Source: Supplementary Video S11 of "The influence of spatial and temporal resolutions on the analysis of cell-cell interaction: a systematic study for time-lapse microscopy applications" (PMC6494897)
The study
The authors use simulated videos and real organ-on-chip videos to ask how pixel size and frame rate affect automatic cell tracking and measures of cell motility and cell-cell interaction. In the real experiments, human BT474 breast cancer cells (HER2+) and peripheral blood mononuclear cells (PBMCs, immune cells) from healthy donors are co-cultured in a 3D collagen I gel in a microfluidic chamber, seeded at about 1 cancer cell to 10 immune cells.

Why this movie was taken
It is one of six cropped regions (Videos S6-S11) from the control case. Each crop is centred on one target cancer cell. Cells are unlabelled; this is grey-scale transmitted light, single panel, with no markers. Images were taken every 20 s for 3 h at 0.454 µm per pixel, so the crop is about 137 µm wide. The file has 541 frames, but only about half are distinct, so many are repeats. No clock or scale bar is printed.

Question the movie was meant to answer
How do immune cells move around the central target cell, and do they interact with it, and for how long?

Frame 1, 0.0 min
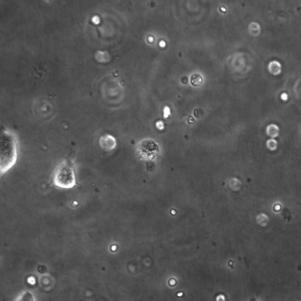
This is a small tumour microenvironment rebuilt in a collagen I gel, where HER2+ BT474 breast cancer cells share a fibrous 3D matrix with about ten times as many PBMCs, mainly lymphocytes with some monocytes and NK cells. In other work, such immune cells crawl amoeboid-fashion, using actin protrusion at the front and myosin contraction at the rear to squeeze between fibres. They touch a tumour cell, then either leave within minutes or form a longer contact that can lead to killing. As this is a control, the film should show baseline searching and contact times.

The target is the central, coarsely granular cell, about 11 µm across, with an uneven lower border and a faint body just below it. The granularity could mean vesicles or early damage; one frame cannot say. The smooth round cell about 9 µm to its side is probably a PBMC, not yet touching. Two compact, highly refractile bodies lie closer, and may be small lymphocytes or dead-cell remnants. Next to the round cell, a tapered cell with a broad, bright base already looks polarised, though its identity and direction of travel are unknown. Ringed, blurred cells lie at other depths, so apparent overlap need not mean contact. No clear immune cell–target contact is visible yet.

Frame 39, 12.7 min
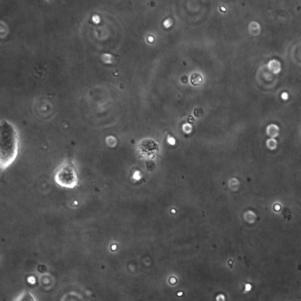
The immune cells are actively searching, and one makes the first apparent contact with the target. The supposed single smooth cell was two overlapping cells: one stays while the other peels away by about 4 min, stretches out and crawls at roughly 2–3 µm/min to the target's lower edge. Its outline meets that border at about 10 min and is clear of it by 12.3 min, so any touch lasted only about 2 min. Shape change and travel fit amoeboid crawling, probably actomyosin-driven. The brief stay suggests scanning without stable adhesion, although a cell passing at another depth could look similar.

The two compact refractile bodies also move, so they are live cells, probably lymphocytes, not remnants. One has settled beside small granular bodies since about 6 min; the other draws up beside it at about 7–9 min, then turns toward the target and now lies about 2 µm from its border, contact unproven. The target stays put and just as granular, showing no visible response. The tapered cell becomes rounder without travelling.

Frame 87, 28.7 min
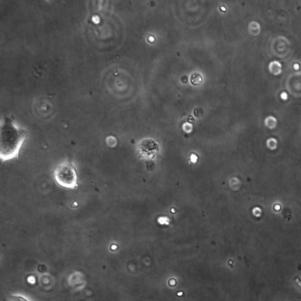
The immune cells are making brief passes at the target and moving on. The lymphocyte-like cell beside it slides along its flank, its outline against the target's edge from about 14.7 to 16.7 min, then turns outward; by 18 min it is stretched, with a thin tail pointing back at the target. That tail looks like a uropod releasing last, perhaps from the target's surface or from collagen, so any touch probably lasted about 2 min. The cell slows and keeps changing shape about 20 µm from the target's centre. The earlier visitor lingers until about 15 min, then crawls away at roughly 2.5 µm/min between 18 and 26 min, alternately lobed and compact, as expected of amoeboid squeezing.

Motility is uneven: the lymphocyte by the granular bodies stays parked, while two round cells farther off, paired until at least 26 min, have separated. The target remains in place and equally granular, with no sign of injury from either visit. At the field's edge, a large cell, probably a cancer cell, becomes angular, suggesting active protrusion and adhesion.

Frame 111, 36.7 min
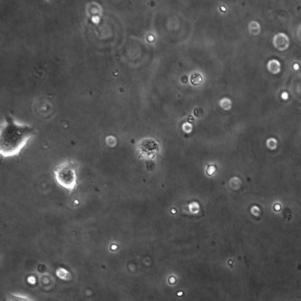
Both cells that had passed close to the target keep leaving, so over this interval immune cells search the gel rather than holding contact. The lymphocyte on the target's flank briefly puts out a lobe on the target side, then reverses, trails a short tail and crawls outward at about 2 µm/min from 30 to 35 min before pausing. It is now roughly 30 µm from the target's centre. The earlier visitor moves on more slowly, passing over a small refractile particle and leaving it in place, with no sign of uptake or dragging.

One of the two separated round cells travels about 20 µm, generally closer to the target, then nearly stops, while its former partner stays put. It blurs and sharpens on the way, and another distant cell comes into focus before elongating, so they are probably also migrating in depth, which flat tracks would underestimate. The edge cell extends its pointed corners further, consistent with slow adhesive spreading. The target remains unchanged and without visible contact.

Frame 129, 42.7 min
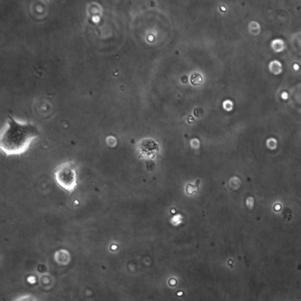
The immune cells are still searching rather than engaging, and a long pause now ends abruptly. The lymphocyte parked beside the granular bodies since about 6 min holds there until 41.7 min, then runs. Followed continuously, it covers about 8 µm in the next minute and leaves the bodies behind, still nearly round. It probably released its hold or squeezed free of a collagen pore. It dims as it goes, so it may also be changing depth, and it gets no closer to the target.

Departure was not one-way. The lymphocyte from the target's flank turns back at about 2 µm/min, dragging a knobbly tail and becoming lobed and forked. The earlier visitor reverses and crosses the refractile particle again, still without taking it up. Such turning fits a wandering search without strong attraction, though guidance by fibres is possible.

The edge cell protrudes slightly further, while the target stays granular, unmoved and without visible contact.

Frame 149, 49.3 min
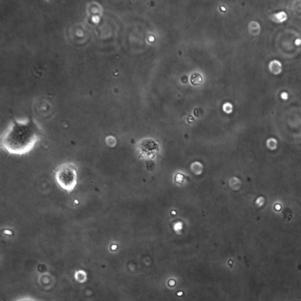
Searching continues without engagement, and what contact there is may be between immune cells. The dim, round lymphocyte that left the granular bodies carries on with the same run, covering about another 10 µm in the next minute, at a peak near 9 µm/min, before it stalls by about 45 min. It stays round, so sudden release or passive slipping is as likely as polarised crawling. The forked cell crawls up beside it, appearing to touch at about 47–48 min, then pulls away toward the target. It ends about 20 µm from the target's centre, with a gap remaining.

The earlier visitor works around the refractile particle, bends against it at 47 min, then backs off. The particle stays almost in place, so probing or loose adhesion fits better than uptake. Farther off, a small, intermittently elongated cell travels about 24 µm at roughly 4 µm/min, among the faster migrants.

The edge cell loses one pointed corner and raises another while its front advances about 2 µm and its far rim begins to enter the field. The whole cell is therefore probably crawling, with its protrusions being remodelled, rather than only spreading. The target remains unmoved and granular, with no visible immune contact.

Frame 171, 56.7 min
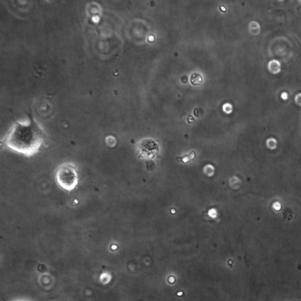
Immune cells keep meeting each other while passing the target by. The forked lymphocyte compacts, then crawls around the target's flank about 13–18 µm from its centre. It comes nearest at about 54 min, still leaving a gap of roughly 4–5 µm, then turns outward, stretched into two lobes as if squeezing through a collagen pore. On the way it draws up beside the round lymphocyte, which had rested for about 11 min and then shifts about 6 µm away within about a minute. A push or release of adhesion is possible, but this cell has set off in a fast run before without a visible neighbour.

The earlier visitor finally leaves the refractile particle behind, travelling about 17 µm at just over 2 µm/min. Small knobs trail it, probably a retracting uropod, and are gone by 55 min. Farther off, a small cell elongates towards a compact neighbour and merges with its outline from about 53 min; contact, engulfment or overlap in depth all remain possible.

The edge cell grows more angular, and its front and rear both move about 2 µm the same way, which supports slow crawling into the field. The target is unchanged and still shows no lasting immune contact.

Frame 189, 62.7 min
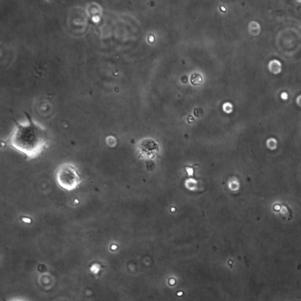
Immune cells again meet each other rather than the target. A compact crawler, probably the earlier visitor, moves about 20 µm at roughly 3 µm/min and draws alongside the round lymphocyte at 58.7 min. By 59.7 min that lymphocyte overlaps a stationary neighbour, having shifted about 13 µm since 56.7 min. It was already on the move before the encounter, so contact may have displaced it but cannot be the whole cause.

The crawler then turns toward the forked lymphocyte, which retreats to about 26 µm from the target's centre and swings back to 21 µm. By 62.7 min the two appear to touch. Chance meeting, adhesion or a shared path through the collagen would all fit.

Farther off, a second outline re-emerges beside the compact cell, probably from the pair that merged earlier, which weakens the engulfment reading. The edge cell creeps about 1–2 µm further into the field, withdrawing one corner while thin spikes lengthen, consistent with retraction fibres or protrusions. The target remains unchanged and visibly uncontacted.

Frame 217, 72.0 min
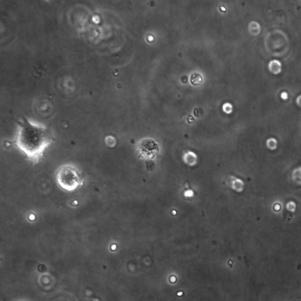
The two immune cells that met near the target stay together only briefly, then go separate ways. They touch at 62.7 min, their outlines overlap at 64 min and are apart by about 65.3 min, so any contact lasted under about 3 min. The ring-shaped cell, probably the crawler, passes to the target side, approaches to about 17–18 µm from the target's centre at 70 min, then turns outward without closing the gap. The compact cell, probably the forked lymphocyte, moves away, changing shape and putting out small knobs. Both outlines stay distinguishable through most of the overlap, so swapped identities are unlikely, though not excluded.

Farther off, another lymphocyte crawls about 18 µm at roughly 3 µm/min and leaves the field by 70 min. The formerly merged pair separates by 66 min and meets again near 70 min, with both cells intact, making engulfment unlikely.

The edge cell shifts about 2 µm inward, its spikes shortening. A small body behind it moves similarly while neighbours stay fixed, so traction on a tether or shared collagen is plausible. The neighbouring large cell begins to put out a small protrusion on its target-facing side. The target remains granular, unmoved and uncontacted.

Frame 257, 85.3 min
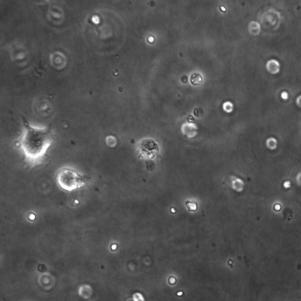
The immune cells still search past the target, and the ring-shaped one shows that part of this search is vertical. It first moves about 8 µm outward, then turns and crawls around the flank at roughly 2.5–3 µm/min. It broadens and blurs on the way, then sharpens beside the granular bodies at 85.3 min, so it probably changed depth and came back. It remains about 20 µm from the target's centre.

The compact lymphocyte visits the small refractile particle, lying against it at about 78–82 min, then backs off and leaves it in place, which fits probing rather than uptake. It makes little net progress while becoming elongated, triangular and then lobed, perhaps for want of traction or a passable pore. Other immune cells enter from the field's border, so the local population is turning over.

The edge cell's rear draws in another 2 µm or so while its front holds, and the body behind it is drawn steadily about 4.5 µm until it lies alongside, strengthening the tether-and-traction reading. The neighbouring large rounded cell enlarges its ragged protrusion toward the target, suggesting that it is beginning to polarise. The target is visibly uncontacted, and its individual granules still sit where they began, while texture inside the neighbouring large cell has rearranged. That stillness suggests the target is dead or nearly so.

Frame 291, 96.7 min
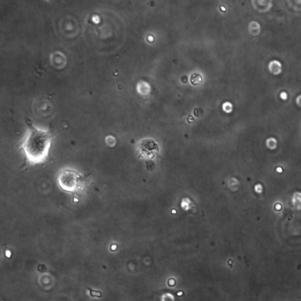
The ring-shaped immune cell makes one of the closest passes at the target for an hour, then leaves, so search still does not become engagement. It blurs as it skirts the target about 12–13 µm from its centre at 91 min, then sharpens and ends about 27 µm away, at about 3 µm/min. A gap of about 2 µm remains between the outlines at the nearest point, and the blur suggests another depth as well, so contact is unlikely.

Two overlapping lymphocytes finally separate: one stays, now dim, while a compact cell emerges by 94 min and ends about 10–12 µm from it. If this is the lymphocyte that ran from the granular bodies, they overlapped for over 30 min, perhaps adhering or merely stacked in depth. A small round cell, previously still, elongates at 89 min and travels about 20 µm, showing that quiet cells can resume migration.

The edge cell withdraws its corners, trailing fine fibres that suggest retraction. Its neighbour's protrusion becomes a diffuse fan, weakening my polarisation reading. The target is unchanged.

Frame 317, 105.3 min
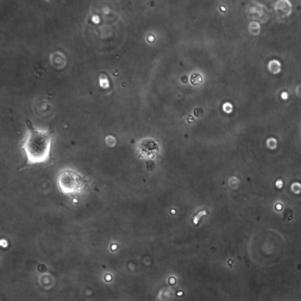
The immune cells around the target disperse, so the target's isolation deepens. The ring-shaped cell barely moves until 98 min, then crawls off at about 3 µm/min, drawn into two lobes at 102.3 min before it turns, as if squeezing through a tight pore. It ends about 36 µm from the target's centre. The compact lymphocyte rounds the small refractile particle, close enough to touch at about 98–99.7 min, then leaves it essentially in place and stretches into a curved shape nearly 40 µm from the target. That again suggests brief probing, not uptake.

Migration is stop-and-go elsewhere. A small round cell covers about 14 µm between 99.7 and 102.3 min, over 5 µm/min, dimming midway as if changing depth, then slows. An elongated crawler near the border rounds up and halts by 102.3 min, probably having lost its polarity.

The edge cell squares off with fine fibres still attached, and its neighbour's fan persists without travel. The target remains granular and visibly uncontacted.

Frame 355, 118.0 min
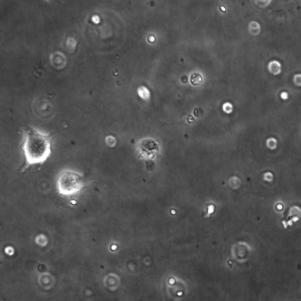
The dispersal I described reverses: the ring-shaped immune cell retreats to about 44 µm from the target's centre by 109.7 min, then turns back at roughly 3 µm/min. It ends elongated, about 25 µm away and still short of contact, so this fits wandering search better than steady repulsion. The compact lymphocyte is active without progress: it forks, extends and retracts a tail, and loops within about 8 µm, perhaps for want of traction or a passable pore.

The fastest mover is the crawler that had rounded up near the border: it re-elongates by 107 min and covers over 50 µm at about 4 µm/min. It heads for the edge cell's large neighbour and at 114.7 min comes within about 2 µm of that cell's border, close enough to touch the small refractile body below it. It rounds up there and turns away within about a minute, so even beside a mobile-looking tumour cell the visit is brief; contact is possible but unproven. Near the field's border, a beaded, lobed cell enters by 113.7 min and abuts a round immune cell by 116 min; constriction or blebbing could give that shape.

The neighbour's fan collapses to a thin process, consistent with retraction, while the edge cell loses an upper corner and extends a lower one. The target remains unchanged and visibly uncontacted.

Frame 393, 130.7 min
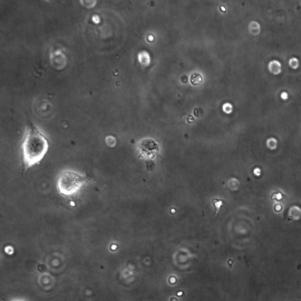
The immune cells keep circling and briefly meeting one another, while the target stays alone. The ring-shaped cell's return fails: it comes to about 20 µm from the target's centre at 120 min, looks banded as it turns at 122.3 min, then retreats to about 41 µm at nearly 3 µm/min. It blurs at 126.3 min, so part of the turn was probably in depth.

The beaded cell separates from its round neighbour, returns to overlap it at 124–126 min, then leaves and draws up against a second small cell by 130.7 min. Another entrant lies against a round immune cell from about 120 to 126 min, then departs. These short meetings fit scanning or crowded paths better than stable adhesion. The compact lymphocyte still forks and loops, ending triangular with a thin tail.

The edge cell narrows toward a spindle, while its neighbour's process has broadened into a point, making my retraction reading too final. The target is unchanged.

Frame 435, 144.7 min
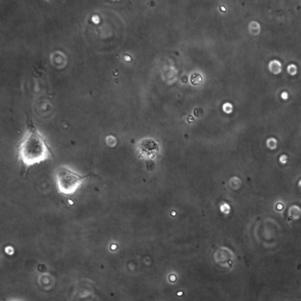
The immune cells keep meeting and passing one another, and one quiet cell resumes migration after such a meeting. The ring-shaped cell overlaps a small round neighbour from about 133 to 137.7 min and is clear of it by 140 min, when the neighbour has become elongated. The neighbour then crawls off at over 3 µm/min. Contact may have prompted this, but stacking in depth, a swap of identities or a spontaneous restart are also possible. The ring-shaped cell blurs as it moves away, probably changing depth, and ends about 35 µm from the target's centre.

The compact lymphocyte finally makes headway, stretching into two lobes about 15 µm out by 140 min, but then backtracks nearly to its start and rounds up. Out-of-focus cells also travel, so searching spans the gel's depth.

The edge cell broadens from a spindle to a triangle edged with fine spikes, and its neighbour becomes angular around its persistent point. Both suggest renewed adhesive protrusion. The target remains granular, unmoved and visibly uncontacted.

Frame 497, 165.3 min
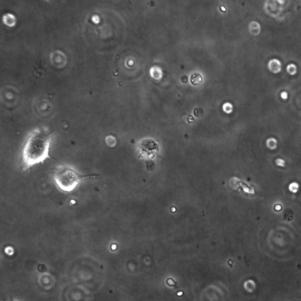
The immune cells are still engaging one another, now for longer, while the target stays alone. The compact lymphocyte leaves its loop, reaches a dim round cell about 12 µm away by 155 min, and becomes lobed and tailed as it works across it. At 165.3 min it is stretched out on the far side, still touching or overlapping. More than 10 min together could mean adhesion or probing, but stacking in depth is possible, and the dim cell neither moves nor visibly changes.

The blurred ring-shaped cell comes no closer to the target than about 24 µm, near 152 min, then turns away at roughly 3 µm/min. It sharpens as it crosses a stationary granular cell at 158–162 min and leaves it unaltered, ending about 18 µm beyond. Its search again combines lateral and probably vertical movement.

The edge cell loses its upper point and lengthens into a tail below. Its neighbour rounds up while a thin process persists, suggesting partial retraction rather than the renewed protrusion I proposed. The target remains granular and unmoved.

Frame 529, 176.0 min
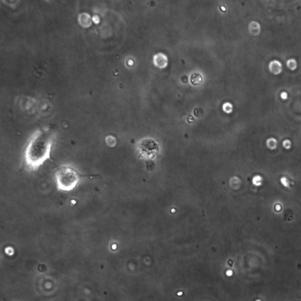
The long immune-cell encounter ends harmlessly, so it looks like extended probing rather than stable adhesion or attack. The compact lymphocyte clears the dim cell by 167 min, shedding or retracting small knobs, and by 169 min a thin tail points back at it, probably a releasing uropod. It rounds up as it nears a mobile neighbour at 170.7 min, then reverses to within about 8–10 µm of the dim cell's centre, which remains intact and unmoved.

The ring-shaped cell returns at 169–170 min to the small bright cell it overlapped before that cell migrated, which has since stopped about 15 µm from its old place. This time the ring-shaped cell turns lobed and blurred and backs away to about 40 µm from the target, while its partner does not move at all. Contact with it is therefore not enough to restart migration. A distant cell travels about 16 µm between 170.7 and 174.3 min and stops against another small cell.

The edge cell's lower tail withdraws into a rounded end, suggesting retraction or movement in depth. Its neighbour keeps a thin process carrying a small bead, so that cell has not finished retracting. The target is unchanged: close to three hours in, the early visits remain its only plausible touches.

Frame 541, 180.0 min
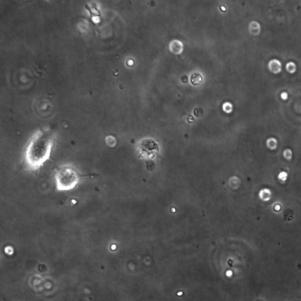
The three hours end with immune cells still searching and the target still alone. The ring-shaped cell elongates and blurs at 176.7–177.3 min, then sharpens and rounds up, probably changing depth as it crawls at just over 2 µm/min to about 48 µm from the target's centre. The compact lymphocyte does not settle beside the dim cell: it looks pinched at 177.3 min, perhaps squeezing through a pore, moves off and rounds up about 8 µm from a small bright cell. A mobile neighbour becomes tailed, crescent-shaped and forked with little net progress, so deformation alone does not carry it far.

Pairing continues elsewhere: an elongated newcomer reaches a small bright cell by about 179 min as that cell's round partner dims, while two out-of-focus cells separate.

Both large cells hold position. The target's granules keep the arrangement they had at the start, whereas the neighbouring large cell has changed its shape and texture. A cell this still was probably dead all along, so the absence of visible killing says little about what these immune cells would do to a live tumour cell. At the target they made only brief possible touches.

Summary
Immune cells and breast cancer cells share a fibrous collagen gel here, and the immune cells search it by stop-and-go, shape-changing crawling that fits amoeboid migration. In other work, front actin protrusion and rear myosin contraction drive such movement; this unlabelled movie cannot show that machinery. One immune cell's outline met the target's border from about 10 to 12 min, and another lay against its flank from about 14.7 to 16.7 min. Afterwards cells passed with a gap, notably at 54, 70, 91 and 120 min, typically crawling at 2–4 µm/min, with one run near 9 µm/min, and repeatedly turning back. Blurring and refocusing suggest that they also searched in depth. Immune cells met one another more often, including one overlap of over 10 min ending by 167 min. Of two large cells, probably cancer cells, one crawled into the field, its front advancing about 14 µm in 72 min, while the other only extended and withdrew protrusions. The target stayed in place for 180 min with its granules in a fixed arrangement, so it was probably dead.

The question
The immune cells wander past the target, turning and pausing, with no sustained approach and no lasting engagement. The only plausible touches came around 10–12 min and 14.7–16.7 min, each lasting about 2 min. The frames at 42.7, 85.3, 130.7 and 180.0 min show the target with a gap around it and unchanged texture. The movie answers partly: it shows the movement well and the lack of stable contact clearly, but one focal plane cannot distinguish membrane contact from passage above or below. Tracks through overlaps, such as 133–138 min, could also have swapped identities. One probably dead target cannot represent the control. Brief contacts need not mean a defect: in other work, resting human NK cells formed fewer and weaker contacts, with shorter conjugation times, than activated ones (PMC3945532).

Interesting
The target had probably died before filming began. Individual granules keep their places for three hours, while the neighbouring large cell's texture rearranges. In other work, ATP depletion or myosin II inhibition steadied intracellular structure in T cells (PMC8508806). Two other control regions of this experiment centre on bright-rimmed cells that change; another centres on a similarly granular, long-still cell. I am fairly confident of death, but a viability dye, a caspase reporter and a HER2 label would test it. If it is right, immune indifference here says little about live tumour cells. The one close approach to a large cell that was still changing shape, at 114.7 min, also ended within about a minute.

Immune cells differ in motility, and some switch. Several round cells barely move for three hours, while one that had been still for over two hours crawled about 15 µm after overlapping the ring-shaped cell (133–140 min), then stopped. When the ring-shaped cell came back at 169–170 min, this cell did not move. Contact could have triggered the first migration, but it was not sufficient the second time, and a spontaneous restart is as likely. Subset labels, a viability dye and 3D tracking could compare restarts with and without contact.

The edge cell may pull on its surroundings. As its rear drew in at about 67–86 min, a small body behind it was drawn about 6 µm until it lay alongside, suggesting a tether or collagen traction. I am fairly confident of the movement, less of the force; imaging collagen and membrane, with beads and myosin inhibition, would test it.

